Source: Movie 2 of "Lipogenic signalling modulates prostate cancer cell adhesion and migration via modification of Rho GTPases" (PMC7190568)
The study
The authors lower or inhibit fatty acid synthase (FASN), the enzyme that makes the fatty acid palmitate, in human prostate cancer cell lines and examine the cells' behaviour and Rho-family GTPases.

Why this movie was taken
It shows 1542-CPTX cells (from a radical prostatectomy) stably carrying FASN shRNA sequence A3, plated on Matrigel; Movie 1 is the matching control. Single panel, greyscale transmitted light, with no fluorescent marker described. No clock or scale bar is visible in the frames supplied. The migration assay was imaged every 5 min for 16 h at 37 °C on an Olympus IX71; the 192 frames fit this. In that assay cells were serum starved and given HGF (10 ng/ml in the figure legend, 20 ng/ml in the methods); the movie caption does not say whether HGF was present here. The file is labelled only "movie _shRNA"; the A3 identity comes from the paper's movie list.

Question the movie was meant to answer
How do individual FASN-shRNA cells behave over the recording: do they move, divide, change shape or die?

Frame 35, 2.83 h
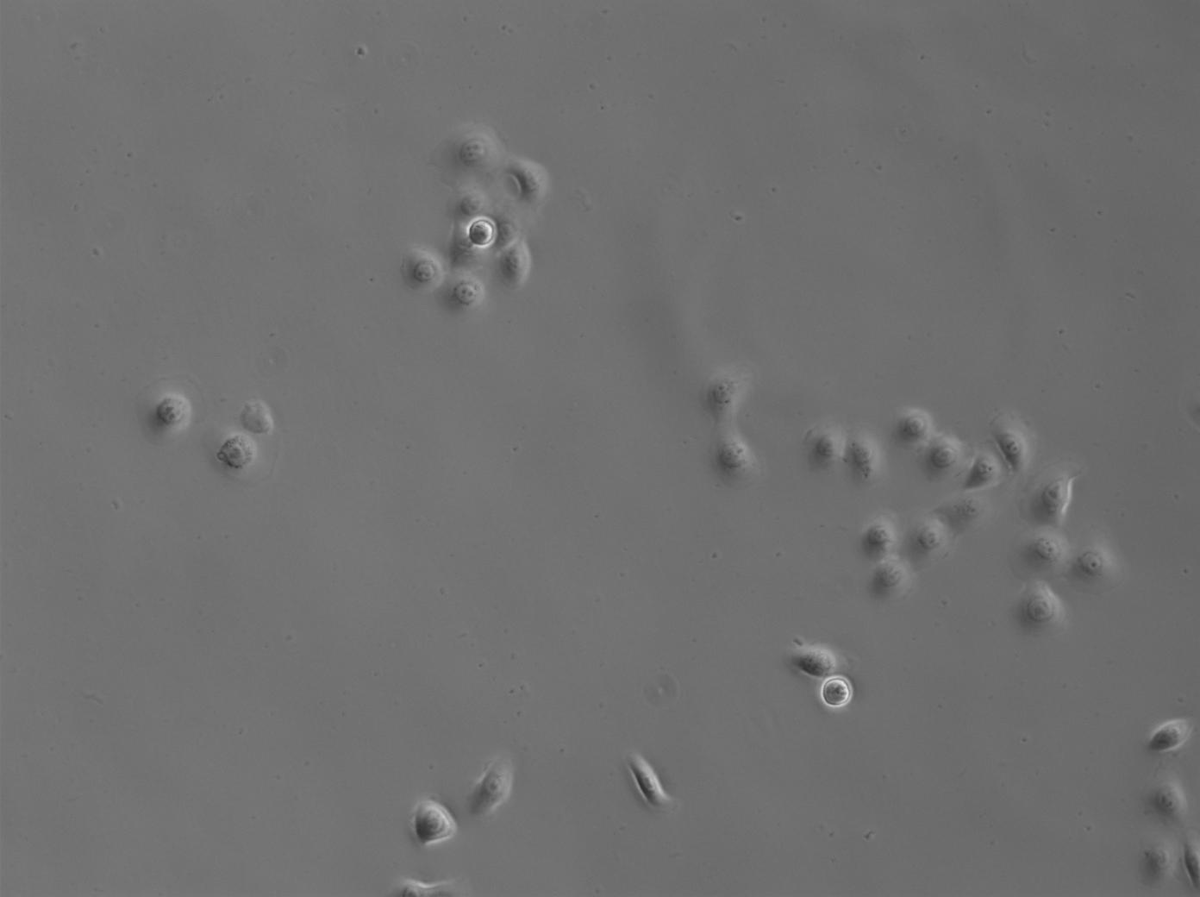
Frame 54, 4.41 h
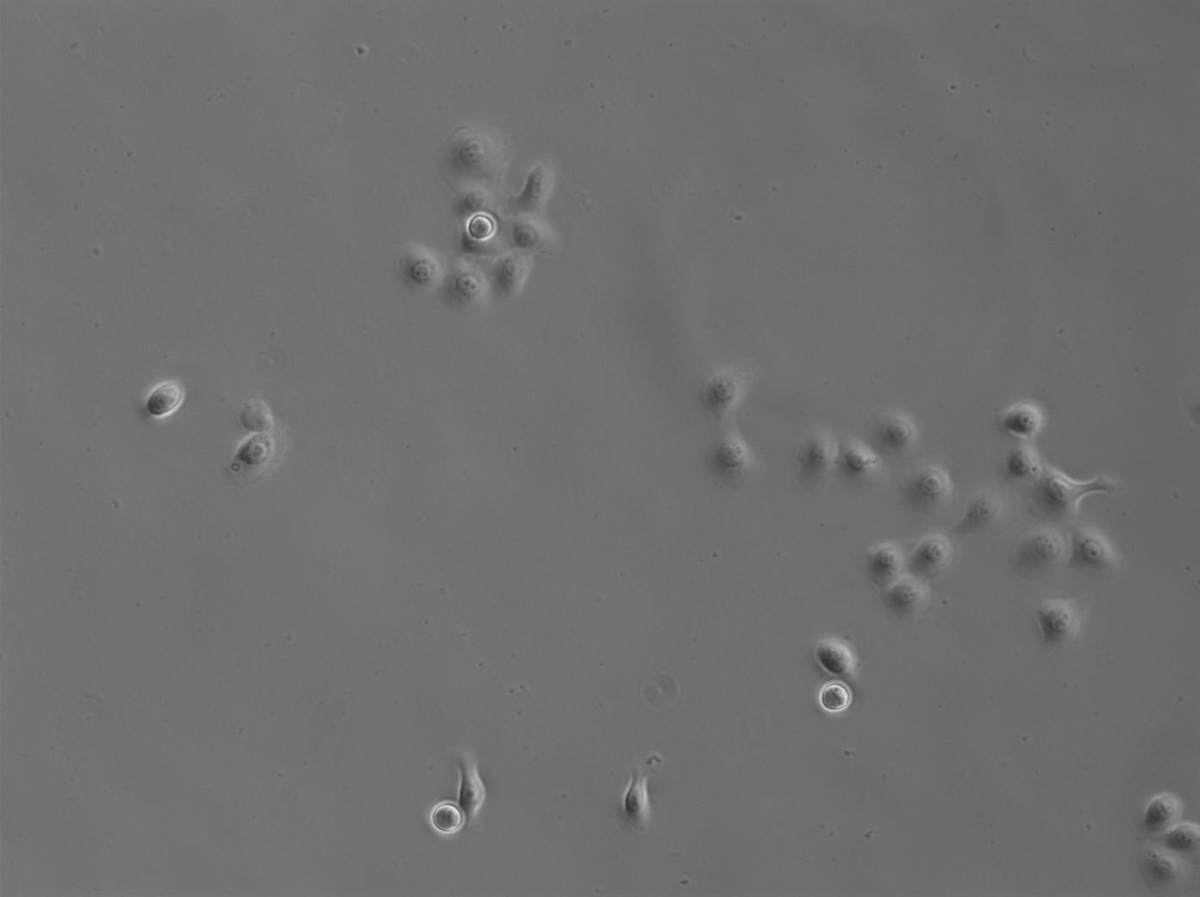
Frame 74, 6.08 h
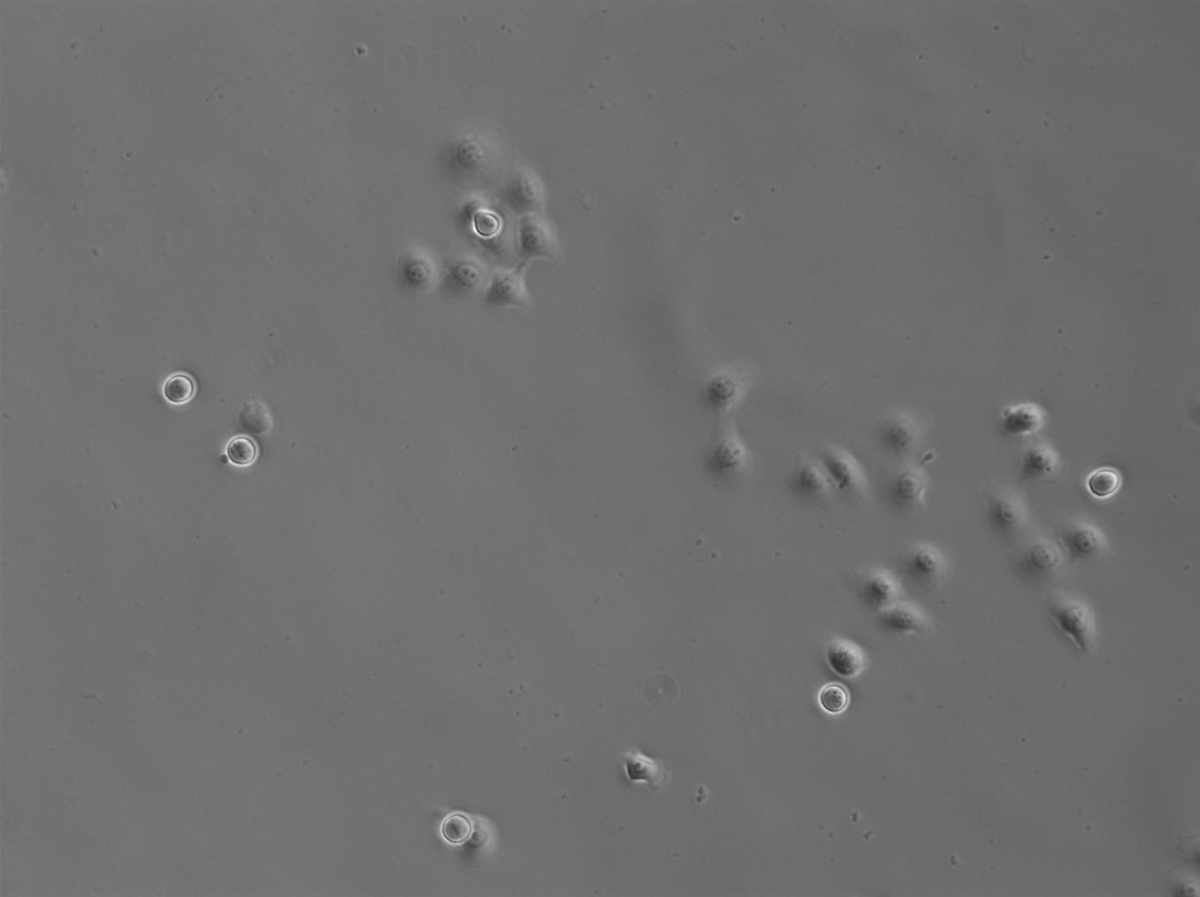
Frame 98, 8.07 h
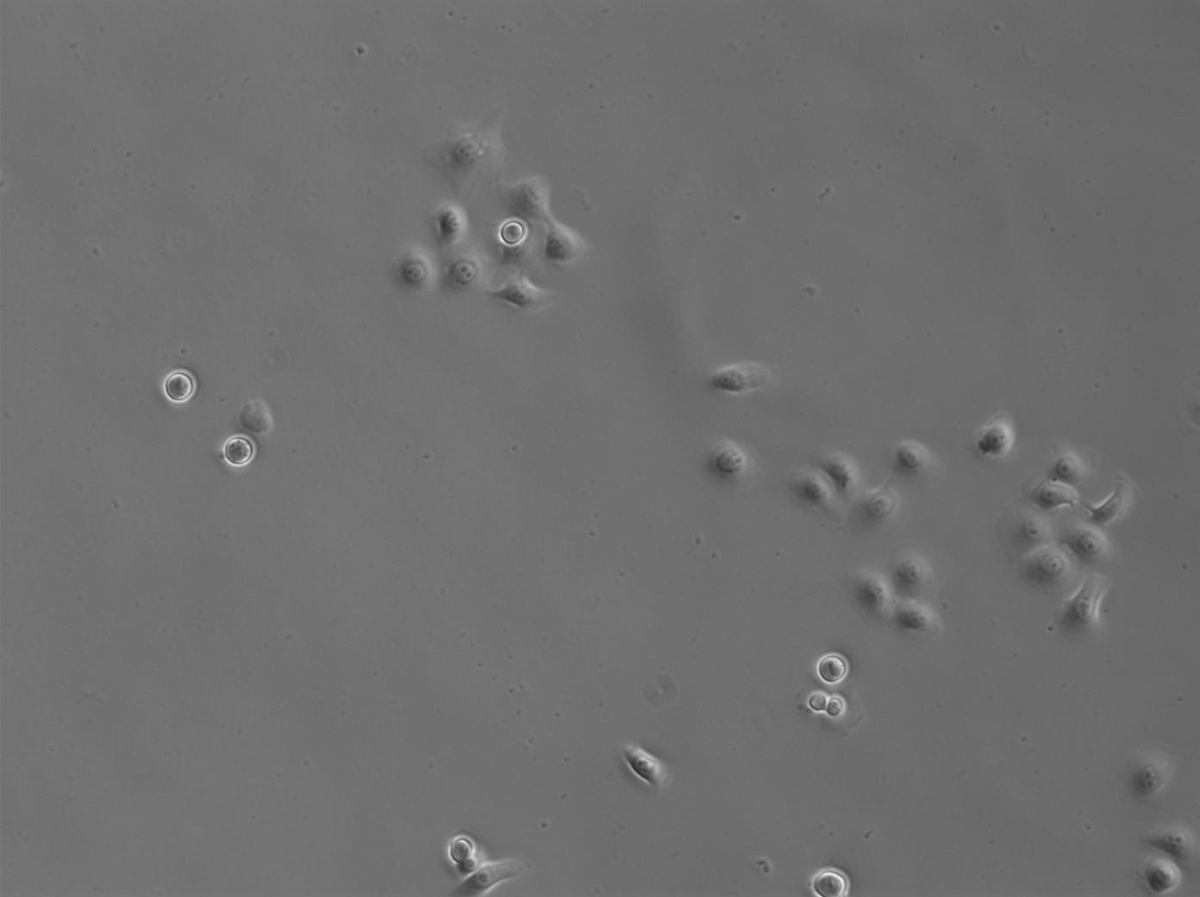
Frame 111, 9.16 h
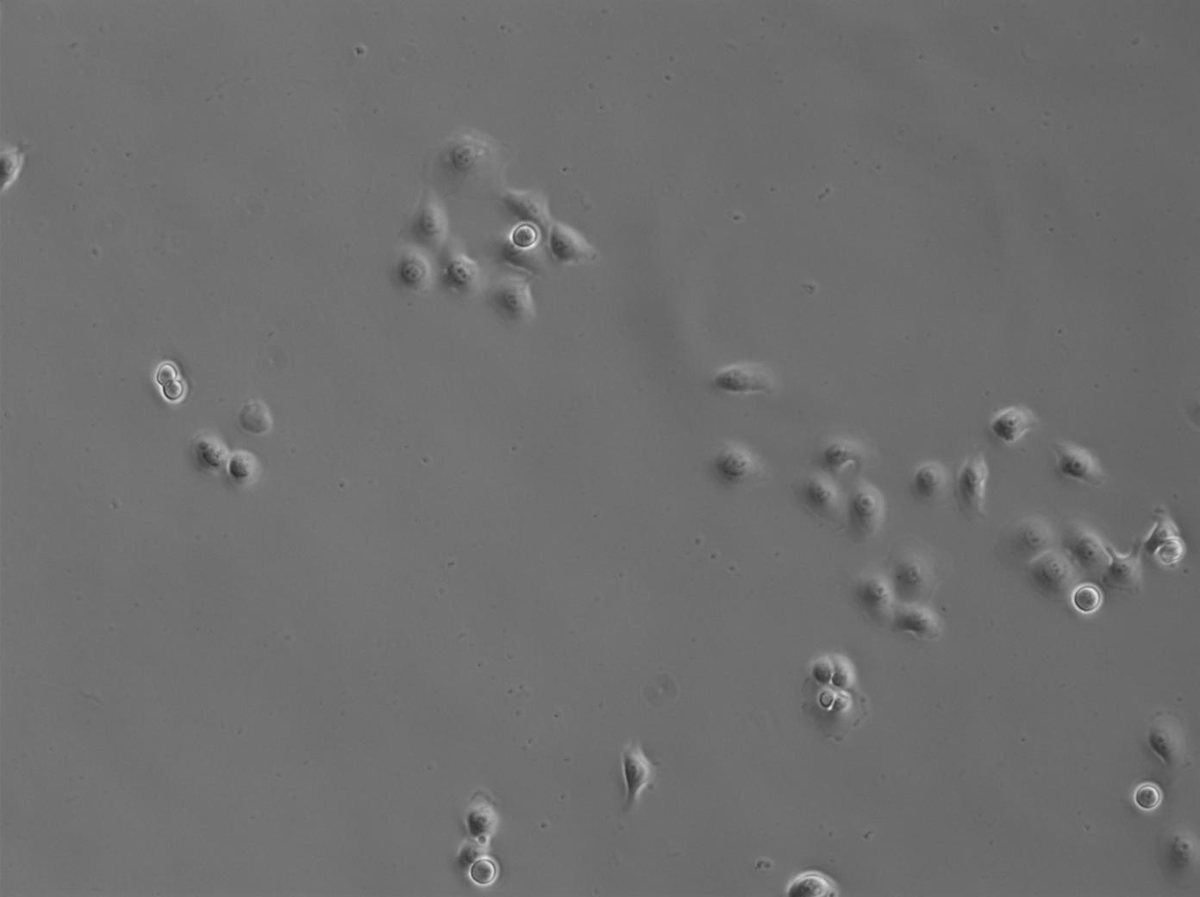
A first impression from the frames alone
Long-rounded cells round at very different times but divide within one window of about two hours. Seen: rounding begins before 0 h, at 3.33 h, about 4.66 h, about 5.7 h and 6.41 h, yet these five cells, far apart in the field, all divide between about 7.25 and 9.1 h. From 1.5 to 6.7 h no division was noted. Two later corner cells, rounded at about 9.0 and 11.65 h, also enter cytokinesis within the same 5 min at about 13.07 h. Known: checkpoint delay is set within each cell, so exit should follow entry by a variable lag and not align across separated cells. Inference: a field-wide condition (temperature, pH, medium or growth-factor state, light dose) may have slowed mitosis and then eased. The rise in motility after about 10.7 h could share that cause. Chance with few cells is the main alternative, and the cell that rounded after 5.83 h and divided on schedule at about 6.8 h argues against a complete block.

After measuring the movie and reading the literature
Slow divisions finishing together: real timing, uncertain cause
In one film of FASN-depleted prostate cancer cells, 5 of the 12 divisions that could be timed came from cells that rounded up over more than six hours yet split within about an hour and a half, but small numbers, selective grouping and fast or slow exceptions mean a shared trigger is not established.

What cannot be tested comes first: there is one knockdown film, no sister field, no temperature log and no mitotic marker, so the cause stays open.

Cells round up for mitosis and stay round until anaphase, normally for about an hour or less. The first reader noticed that five FASN-shRNA cells rounded at very different times yet divided close together. The pixels bear this out for 5 of 12 timed mitoses. Rounding begins before frame 1 and at frames 39, 56, 69 and 78; exit begins at frames 89, 91, 108, 100 and 104. Exits span 1.6 h, entries more than 6 h. One exit, the lower-left cell, is blebbing and unequal rather than a clean cleavage. The two corner cells furrow in the same frame, 158, after 4 h and 1.5 h. Drift, focus, lamp level and repeated frames do not explain this.

The interpretation is much weaker. Selecting cells that exit in one window forces early rounders to have long durations, so every timed cell must be tested. Among all 12, shuffling durations gives exit clustering this tight in 20- to 27-frame windows 8-32% of the time; a 40-frame window gives 1.7%, and the exit-free stretch (157 rounded-cell frames) 3.9%. These are borderline, uncorrected values. Individual cells also contradict a simple brake and release: one rounds at 75 and divides at 82, and one rounding at 110 still takes 4 h. The five cells occupy three sites, not five.

The control film has mitoses up to 2.5 h and 18 timed divisions spread from frame 53 onward without clustering. If it shares the run, which is not stated, a stage-wide fault is unlikely. A condition confined to the knockdown well remains possible. In its favour, knockdown motility rises after about frame 96, even in a cluster without divisions, while control activity is flat; against it, onset differs between regions and one undivided pair hardly changes.

The simpler contrast is that rounded time is longer and more variable in knockdown (median 1.8 h, n=12) than control (0.9 h, n=18), p=0.017, one film each. Whether FASN loss causes it is untested.

The paper reports reduced proliferation and no apoptosis; the passages and figures opened (Fig 1, Fig S1) do not report mitotic timing. The nearest opened paper relates entry time to mitotic duration under light stress. Verdict: observation confirmed; shared cause not separable from chance; variable slow mitoses plus selection is the best account (about 65%).

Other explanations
1. Field- or well-specific condition that eased at about 7 h (medium equilibration, HGF/serum state, recovery from plating). About 25%. FOR: exit-free interval; contrast-normalised activity is 0.26-0.32 to frame 96, then 0.40-0.48, and also rises in the upper-left cluster, where no division was seen before 171 (0.16-0.20 to 0.28-0.35), so it is not just daughters; control activity is flat (0.62-0.67 after a low first bin of 0.53). AGAINST: the 75 -> 82 division, the 4 h mitosis 110 -> 158, motility onset varies by region, the undivided middle pair hardly changes (0.08-0.11 to 0.11-0.14) and the left trio falls after frame 112. Needed test: sister fields and logs; not available.
2. Run-wide stage temperature or light-dose effect. About 5%. AGAINST: the control divides at 53-76 with 4-19-frame durations and no common exit window; background level steady; a cumulative light dose should worsen rather than ease. Holds only if both films share a run, which is unknown.
3. Local coupling in adjacent pairs. About 3%. Pairs exit 8 and 15 frames apart; the fifth cell is isolated.
4. Imaging artefact (skipped frames, drift, focus). <2%. Rejected, checks.

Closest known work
Nearest opened: PMC10620154 (matched passages): high 488 nm light prolongs mitosis in RPE1 cells, and it plots time of mitotic entry after imaging start against mitotic duration. Same: mitotic length against imaging time. Differs: fluorescence, delays of minutes (28.8 versus 19.8 min), no common exit window in the passages read, no FASN. Left as new: only the descriptive pattern of hours-long mitoses in one FASN-shRNA field, 5 of which exit within 1.6 h; no mechanism.
PMC6258763 (abstract only): lipid accumulation in drug-arrested and slipped cells; ACC inhibitor TOFA blocks it. Same: lipid synthesis and mitotic fate. Differs: antimitotic drugs.
PMC12550545 (abstract only): review of mitotic duration and fate, including environmental stress.
PMC7557210, PMC8164108, PMC7411002 (abstracts only): FASN inhibition in prostate or colorectal cancer; no single-cell mitotic timing mentioned.
A direct search for fatty acid synthesis at mitotic exit returned no matching paper. A Cell Cycle 2014 paper on this is recalled from memory only and was not tested; it could make long mitoses after FASN loss already known.

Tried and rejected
A ring-template detector over-detected and was dropped. A halo-fill detector was used to find candidates only; times were read by eye, by one reader, not blinded. The control census is incomplete at edges and for brief mitoses, and one control timing strip missed its cell, so that time rests on a check. Naive rate comparison (0 of 8 early exits) was rejected as proof because windows were chosen after seeing the data and exit probability depends on mitotic age. A simulation giving 1.4% for five long mitoses exiting within 20 frames favours a shared cause but was not relied on, because its entry model is arbitrary. Drift, focus, lamp and duplicated-frame artefacts checked and rejected. I first misassigned the corner cells; a check shows the earlier-rounded one is the lower cell at frame 142.

